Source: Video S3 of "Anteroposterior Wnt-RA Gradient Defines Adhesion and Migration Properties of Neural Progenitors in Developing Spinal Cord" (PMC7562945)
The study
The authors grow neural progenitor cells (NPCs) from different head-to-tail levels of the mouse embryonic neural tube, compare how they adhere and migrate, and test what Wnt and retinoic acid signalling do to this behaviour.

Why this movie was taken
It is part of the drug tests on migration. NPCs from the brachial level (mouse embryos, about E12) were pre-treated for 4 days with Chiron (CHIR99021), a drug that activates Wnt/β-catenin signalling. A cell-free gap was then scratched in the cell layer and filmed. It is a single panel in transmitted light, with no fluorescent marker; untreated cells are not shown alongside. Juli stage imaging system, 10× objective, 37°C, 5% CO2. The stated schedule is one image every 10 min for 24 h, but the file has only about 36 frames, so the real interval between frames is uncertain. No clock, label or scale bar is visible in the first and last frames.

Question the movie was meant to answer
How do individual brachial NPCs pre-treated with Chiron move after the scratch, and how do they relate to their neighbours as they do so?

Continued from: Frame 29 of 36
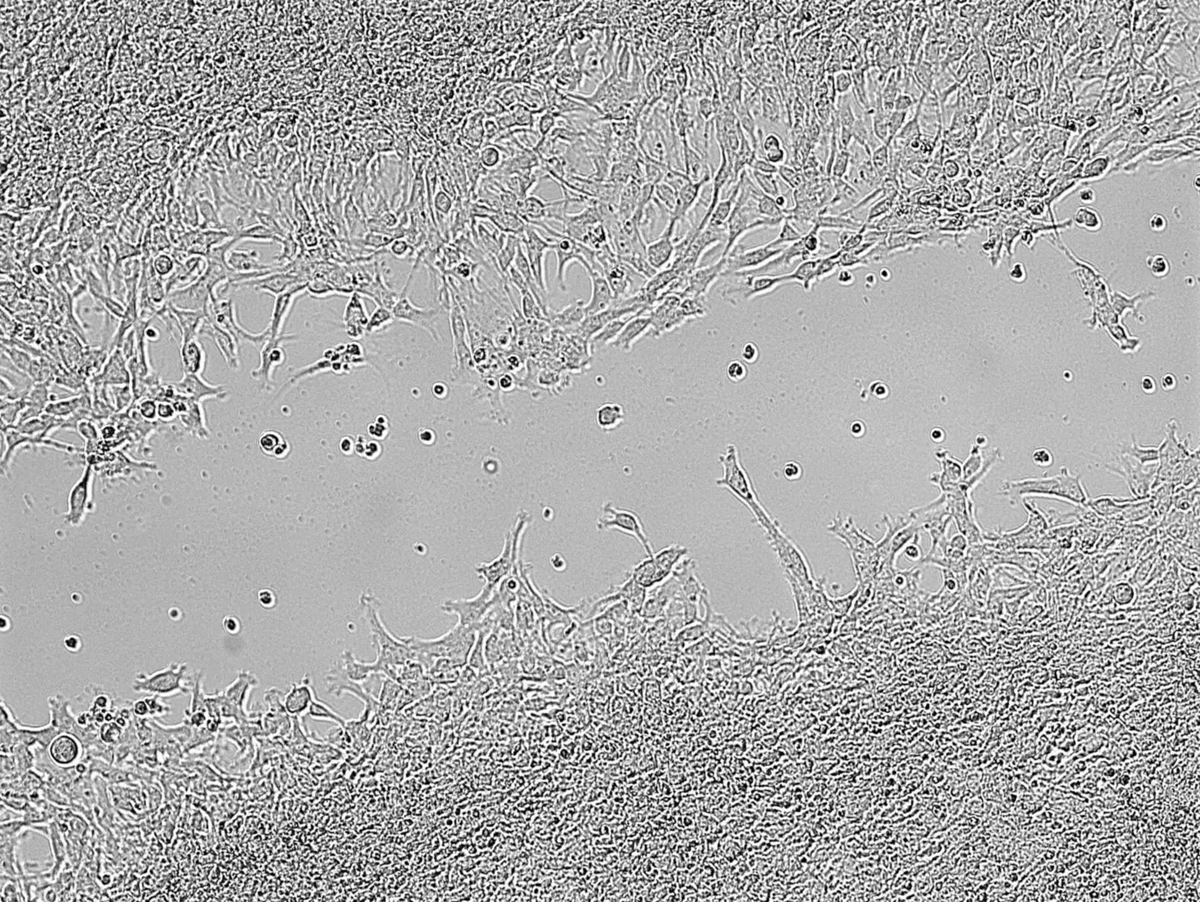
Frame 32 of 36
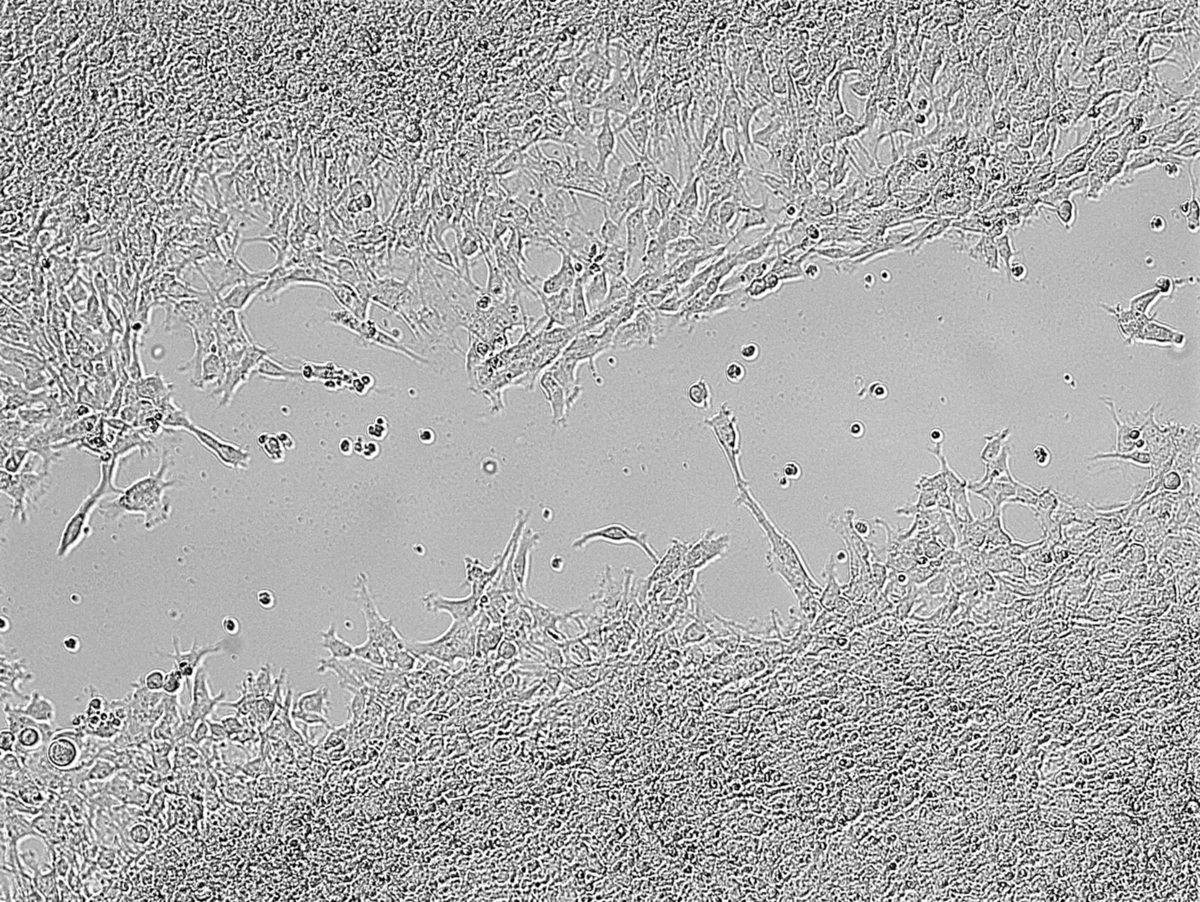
The progenitors' links are still breaking under strain, but others form nearby. The fine tether on the upper sheet lengthens further and then disappears, and the freed cells pull together into a compact, forked group. They stay joined to each other and travel little afterwards, so what detaches here is a small cluster. The tether was probably being stretched between the group's own traction and the margin.

On the lower sheet, two neighbouring leaders arch toward each other and join, enclosing a bare pocket, so sideways contact can rebuild the front. The retracted leader still points into the gap but gains no ground. Its neighbour, a slender cell on a thin stalk, swings over to lie along the margin, so a held cell can turn without advancing.

The cell laden with rounded bodies has almost stopped, and a process from the upper sheet now appears to reach it. The rounded escapee briefly elongates, rounds again, and after crossing about three cell widths alone ends close to the tip of the neighbouring column, with contact unclear. Isolation again looks temporary for some cells, though Chiron's role remains untested.

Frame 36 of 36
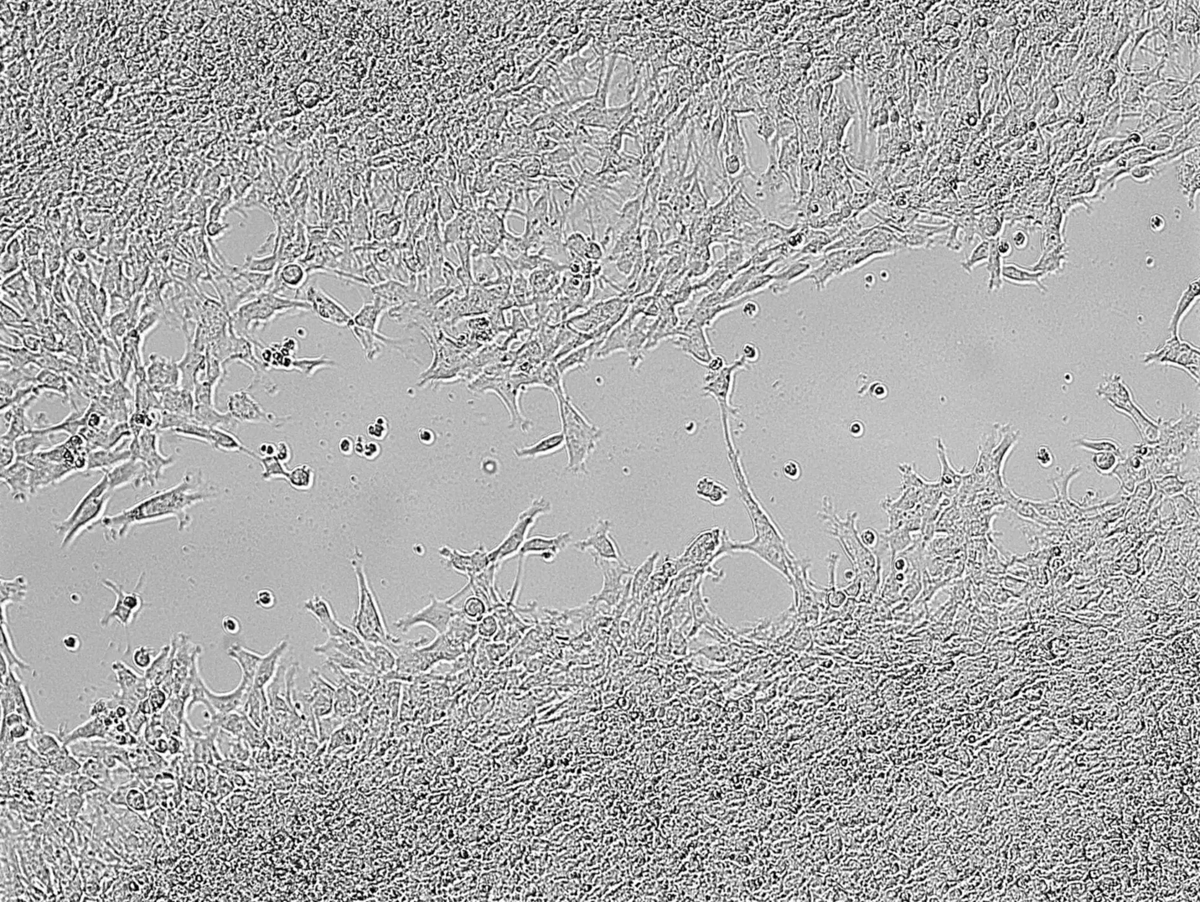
The progenitors have begun to span the gap while still linked. The long lower-sheet column reaches the place where the rounded escapee sat, and that cell probably joined its tip. The column then meets a corner of the upper sheet that has itself pushed down. Its middle thins to a strand, suggesting tension between two anchors, although a mature junction cannot be seen. At its base it joins a neighbouring leader sideways, enclosing another bare pocket.

Separation also continues. A small branched cell carrying a rounded body leaves the lower sheet and crawls into the gap, remaining alone at the end. On the upper sheet, a broad leader loses its tether but stays beside a spindle-shaped neighbour; another leader reaches a clump of rounded bodies, then draws back, leaving a small angular cell on a fine thread. The body-laden cell is drawn in against the upper margin, where its bodies become spread over several touching cells.

The gap is still open along most of its length, but has narrowed to roughly a quarter to a third of its starting width. Over the movie, these cells move individually within flexible, breakable chains, with occasional escape. Whether Chiron loosened or strengthened those links needs untreated controls.

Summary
After scratching, the brachial progenitors fill the gap as linked populations whose contacts stretch, break and re-form. In frames 1–6, edge cells extend processes, and the lower front flattens into a band of touching cells. By frames 11–16 the upper sheet loosens into elongated cells joined at ends and sides and advances farther; the lower sheet stays denser and sends out branched leaders. A first small cell breaks from the upper front at frame 17 and crawls alone until the front meets it. In frames 21–29, leaders draw out strands and columns, and another escapes when its stalk fails. By frame 32 a small cluster is free and two lower leaders have joined sideways. By frame 36 a long column reaches the upper sheet, a small branched cell remains alone, and the gap is about a quarter to a third of its starting width. Leader traction against contacts with followers probably drives this; no molecule was visible. If 36 frames span 24 h, each step is about 40 min, which is unconfirmed.

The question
The Chiron-pretreated cells move individually in shape and speed, yet mostly keep touching neighbours: as a flattened front (frame 6), a loose network and strands (frames 16–21), and columns (frames 29–36). Neighbours are pulled along, left behind, turned side by side along the margin (frame 26) or rejoined sideways (frames 32–36). Single cells and small groups separate from frame 17 on, but several are met again by a front or column. Movement is therefore mainly collective, through flexible links. The paper's companion film of brachial and tail cells labels brachial migration "individual" and tail migration "collective": its brachial cells enter the gap as loose, scattered elongated cells, its tail cells as a continuous sheet. The treated cells here look more connected than that brachial field, though looser than the tail sheet. This fits Wnt activation shifting brachial cells toward tail-like collective movement. It does not prove it, because the treated sheets are far denser and each condition is one field. The crowded interiors cannot be followed cell by cell.

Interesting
1. The two sheets behave differently in one dish: the upper one loosens deep behind its margin, the lower stays crowded (frames 21–36). Local density, scratch damage or substrate could set how readily cells loosen, and density could equally explain the contrast with the brachial companion film. The difference is clear, its cause unknown. Repeat treated and untreated scratches at matched densities, with nuclear tracking and N-cadherin staining.

2. Links behave like loaded strands: a stalk recoiled after its leader detached (frames 27–29), and the final bridge thins between two sheets (frame 36). In neural crest cells, N-cadherin contact weakens nearby substrate grip, and the resulting tension across the contact is needed for separation [PMC5988567]; these cells may do something similar. I am moderately confident of the tension, not of the mechanism. Laser-cut strands and measure recoil, with and without myosin inhibition, using traction microscopy.

3. One cell, separate or barely attached for most of the movie, goes from carrying no rounded bodies (frame 6) to at least five (frame 23) while crawling along the upper margin with fine radiating processes. Meanwhile some cells in the sheets round up and break into dark blebs (frames 20–23 and 27–34), so corpses are probably still being made. The collector may be a progenitor that binds dying cells, or a contaminating microglia-like phagocyte; microglia engulf dying neurons in zebrafish spinal cord [PMC4553390]. Accumulation is clear, engulfment is not. Stain for a microglial marker and feed pH-sensitive labelled apoptotic cells.

